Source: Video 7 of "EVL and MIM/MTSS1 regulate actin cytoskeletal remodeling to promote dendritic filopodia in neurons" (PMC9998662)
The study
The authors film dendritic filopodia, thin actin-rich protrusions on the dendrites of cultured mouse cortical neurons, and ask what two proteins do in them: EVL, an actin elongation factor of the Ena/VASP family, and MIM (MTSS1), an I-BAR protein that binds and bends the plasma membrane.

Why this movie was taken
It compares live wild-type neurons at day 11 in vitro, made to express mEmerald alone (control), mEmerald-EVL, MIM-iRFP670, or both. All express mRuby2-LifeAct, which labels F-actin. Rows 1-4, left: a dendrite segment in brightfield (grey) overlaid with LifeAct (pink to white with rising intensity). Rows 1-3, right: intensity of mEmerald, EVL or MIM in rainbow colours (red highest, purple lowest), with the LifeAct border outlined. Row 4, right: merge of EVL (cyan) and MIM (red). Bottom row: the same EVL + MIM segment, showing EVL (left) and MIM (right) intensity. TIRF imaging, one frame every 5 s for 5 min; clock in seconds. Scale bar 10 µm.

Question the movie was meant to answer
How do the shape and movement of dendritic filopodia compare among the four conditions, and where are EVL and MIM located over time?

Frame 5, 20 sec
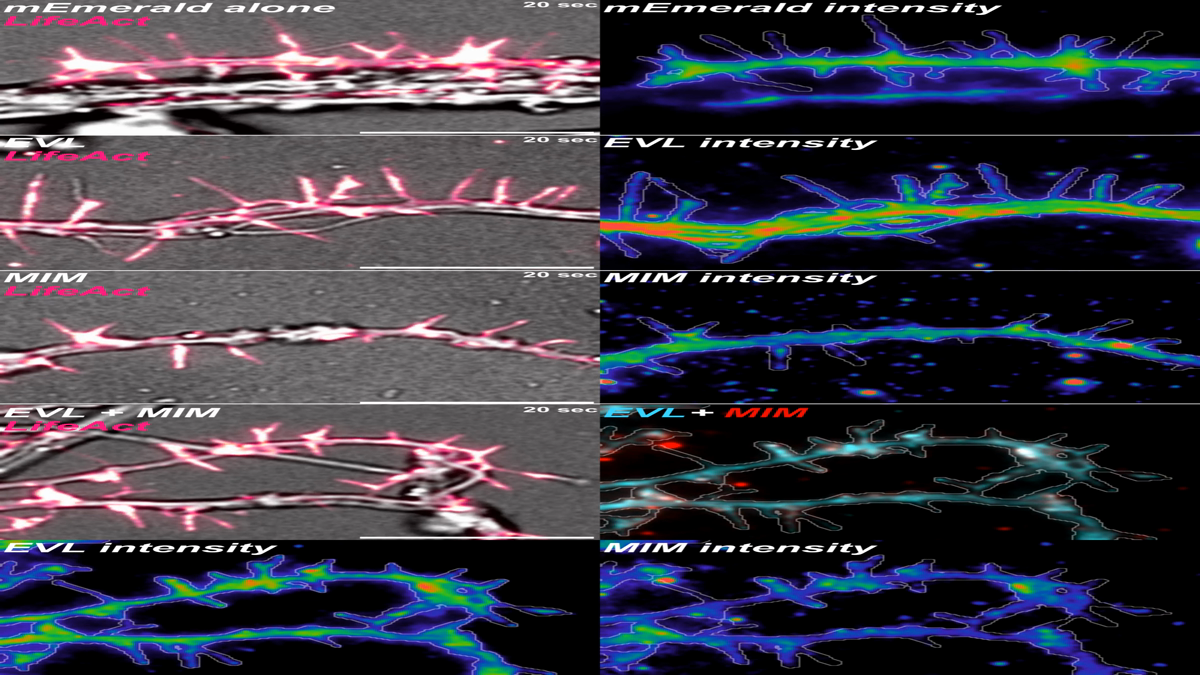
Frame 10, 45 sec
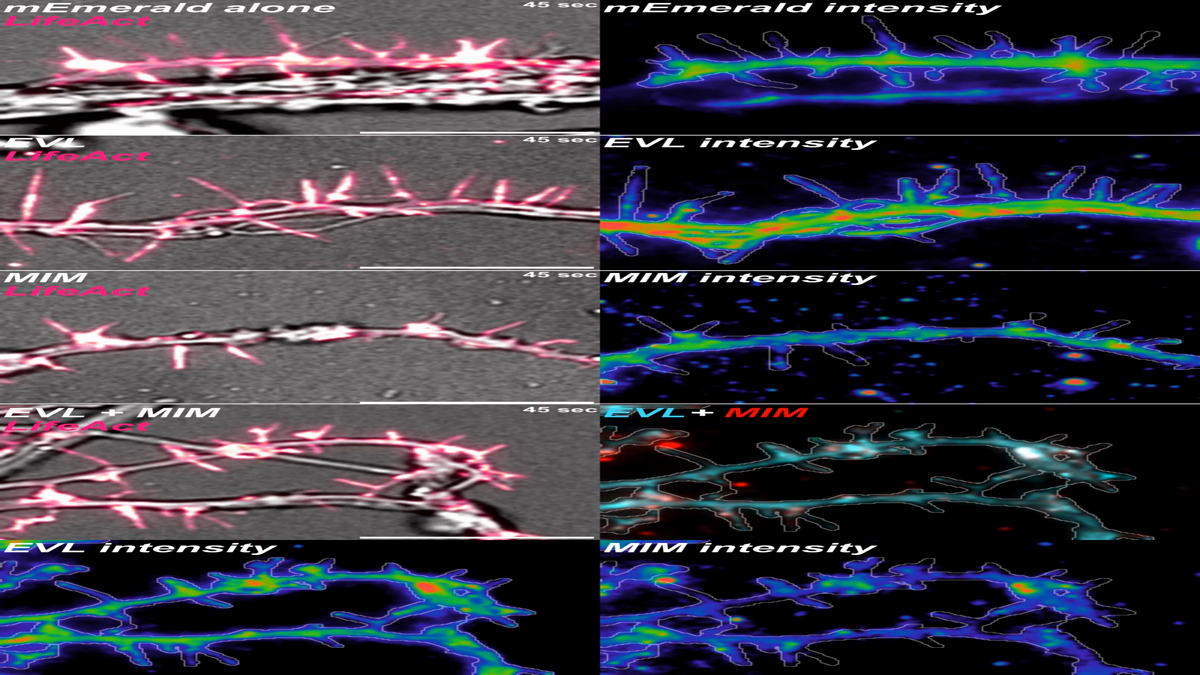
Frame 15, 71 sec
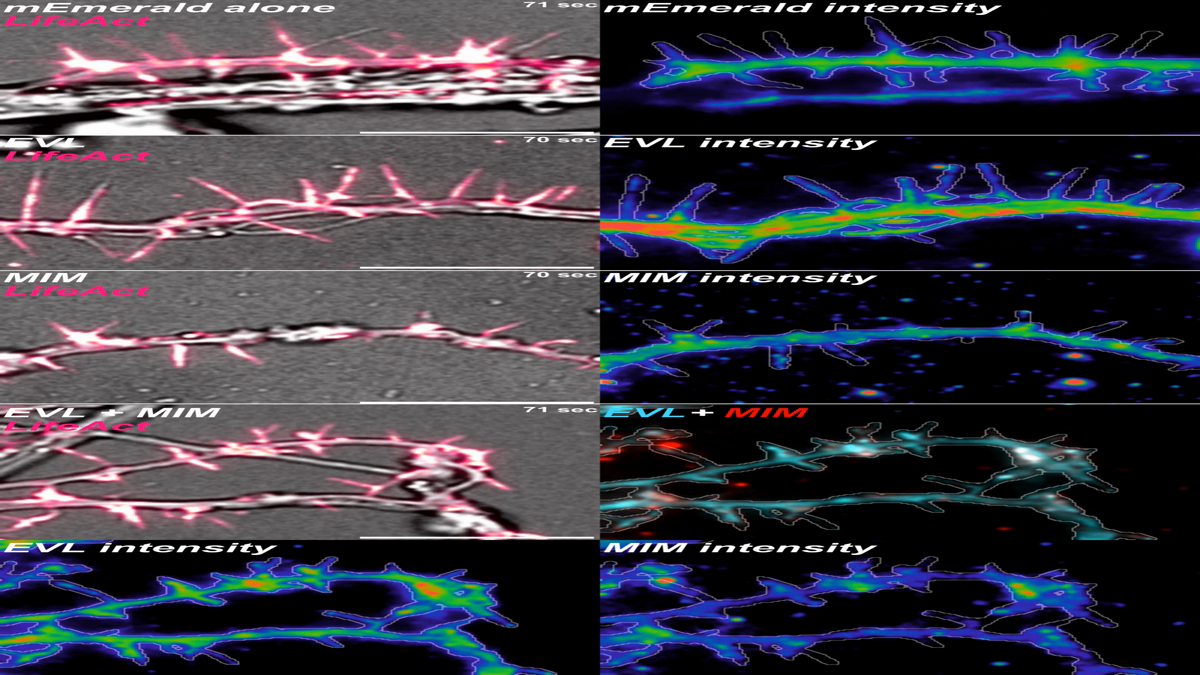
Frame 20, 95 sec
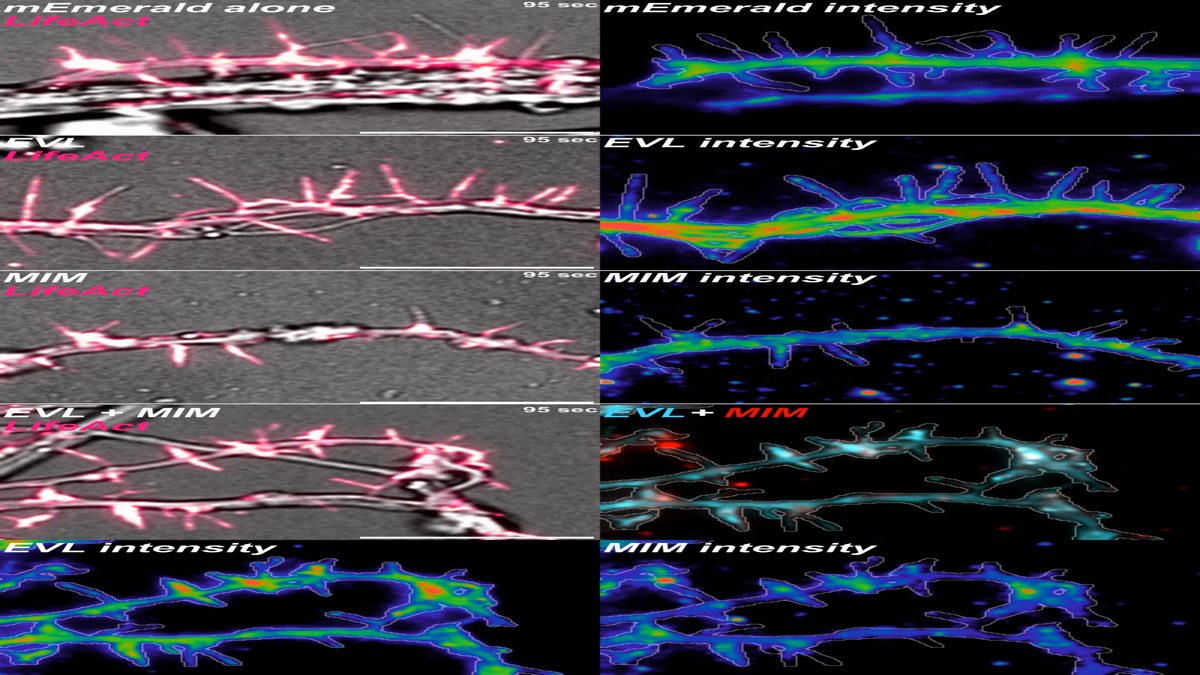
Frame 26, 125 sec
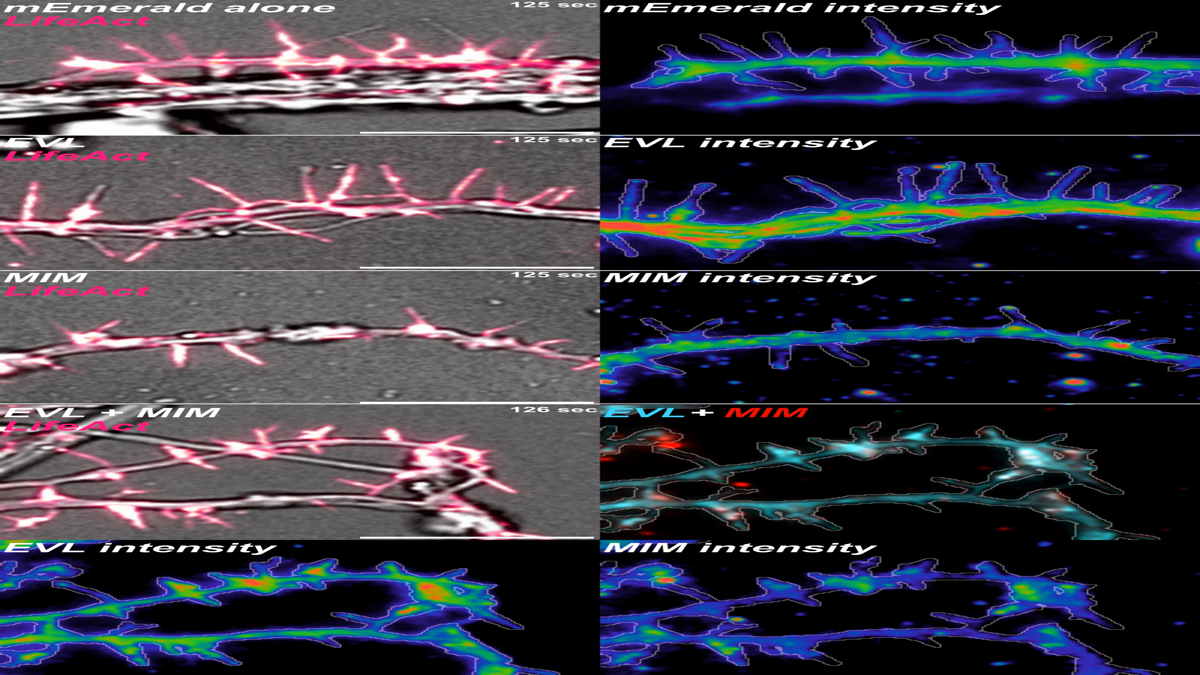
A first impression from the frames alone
A LifeAct-poor filopodium kinks, straightens and stands up repeatedly, once before LifeAct returns. Frames: the outer shaft kinks by 20 s, straightens by about 55 s, bends again by 85 s, leans at 175-200 s, is upright by 210 s, then swings over and back at 255-270 s. At 210 s it is upright at nearly the same length while still LifeAct-poor; faint LifeAct returns only by 220 s. Established: filopodial stiffness comes mainly from bundled actin, and twist in the core can bend filopodia in other cells. Inference: the bundle is thin or poorly cross-linked (possible if EVL elongates filaments faster than they are bundled), and force or torque from the basal actin reorients the whole tube. Recovery of posture without visible refilling is not explained by the background.

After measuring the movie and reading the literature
A swinging filopodium whose actin label comes and goes
One thin dendritic protrusion really does pivot back and forth three times in five minutes while its actin label fades and returns, but the label may only be leaving the very thin layer the microscope lights up, and similar label-poor swinging protrusions are seen in neurons without added EVL.

This is one filopodium, and the decisive test, its height above the glass, cannot be run on this movie. An indirect test came out against a large lift.

The motion is real. Viewing every frame and tracking the brightfield tube gives three large pivots, down to 9, 21 and 30 degrees and back to about 70, plus a mild lean. The movie is stretched about 2.8-fold horizontally, which exaggerates the kinks. By eye the outer tube stays mostly straight and hinges at the tip of the LifeAct-rich wedge.

The headline order holds in 1 of 3 pivots: the tube is upright at 210 and 215 s with LifeAct at background, which returns at 220 s. In pivot 1 LifeAct returned while the tube was still bent; in pivot 3 both recovered in the same frame.

Does LifeAct-poor mean actin-poor? I doubt it, at about 60%. LifeAct is collected only from a thin TIRF layer. The 13 largest LifeAct steps are matched in sign by EVL in 13 of 13, some losses and returns take one 5 s frame, and the neighbour stays bright. LifeAct was near zero before the large swing in 2 of 3 pivots. This fits a tube leaving and re-entering the layer. Against it, the brightfield tube is no wider in LifeAct-poor than in LifeAct-containing upright frames (0.30 um in both), though the measurement does register blur in a knockout tube. A lift of a few hundred nanometres would escape this test. EVL is also clearly present in 5 of 17 LifeAct-poor frames, and it binds actin, so joint loss is not decisive. Two frames show LifeAct at an older position than brightfield.

EVL overexpression is not needed for this kind of behaviour: one EVL-knockout tube in Video 3 swings and folds while LifeAct-poor, and LifeAct-poor tubes appear in the mEmerald and MIM rows. I did not count rates, so an EVL effect on frequency remains open.

The paper's text, Figs 7, S7 and 8 neither show nor measure the event. In the review history the authors concede that distal filopodia can be out of the TIRF plane. Nearest in print, PMC9068697 describes growth-cone filopodia whose rigid tips swing about a flexible cofilin-rich base, 15 of 79 'searching'; PMC8960877 and PMC5736583 show sweeping and rotation. What is left is a dendritic, LifeAct-poor example. The cause of the swing is untested.

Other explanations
(a) Real distal F-actin loss or a thin bundle, with basal force setting posture (first reader), about 18%: fits sharp BF and EVL present without LifeAct in 5/17 frames; against: return within 5 s, and a straight rather than limp shaft (by eye). (b) A cofilin-decorated, more flexible region, about 10%: PMC9068697 finds bending at the transition between cofilin-rich base and Lifeact-rich tip, matching a straight tube hinged near the base; against: there the moving tip is Lifeact-rich, here it is LifeAct-poor; no cofilin marker. It could explain the hinge while TIRF explains the label. (c) Display threshold plus channel lag, about 7%: lag shown at 25 and 175 s, but cannot by itself explain 210-215 s; threshold untestable in this rendered movie. (d) Bleaching, field-wide focus, splicing: excluded by stable neighbour and continuous clock. Remaining 5% other. EVL-specific 'elongation outruns bundling' is disfavoured by one EVL-knockout tube, not excluded, as rates were not compared.

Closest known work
Nearest: PMC9068697 (opened): rat hippocampal growth-cone filopodia; 15 of 79 'searching', with lateral movement of a rigid protrusion and bending at the cofilin-fascin transition, kinks about 90 deg, imaged with Lifeact and cofilin. Same: straight neuronal filopodium swinging about a hinge near its base within seconds. Differs: growth cone not dendrite, Lifeact-rich tip. PMC8960877 (opened): filopodia of several cell types sweep, bend and buckle through actin twist; differs: Lifeact-filled, passages read were not dendritic. PMC5736583 (opened): growth-cone filopodia rotate helically in 3D by label-free DIC; no actin channel. PMC13590087 (abstract only): fascin present in dendritic filopodia. Left as new: only the dendritic, LifeAct-poor setting, and one pivot recovering before LifeAct.

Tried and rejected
Bleaching, field-wide focus and splicing: rejected (neighbour stable). Defocus of the tube: tested, negative (width 0.30 um in both groups, p=0.56; fringe p=0.12); this counts against a large lift. A first blur control used a wrong background and was discarded; redone in a check. Angle alone does not set LifeAct (rho 0.40; low in 7/44 upright frames); LifeAct is also lower with greater fitted length (rho -0.46, which thinning or lift would both give) and with larger tip steps (rho -0.44). Channel lag: real at 25 and 175 s, insufficient for 210-215 s. Earlier statement that LifeAct dropped before the large swings: narrowed to 2 of 3. Earlier cap count of 15 corrected to 13. Torque or chirality cannot be tested in 2D at 5 s.

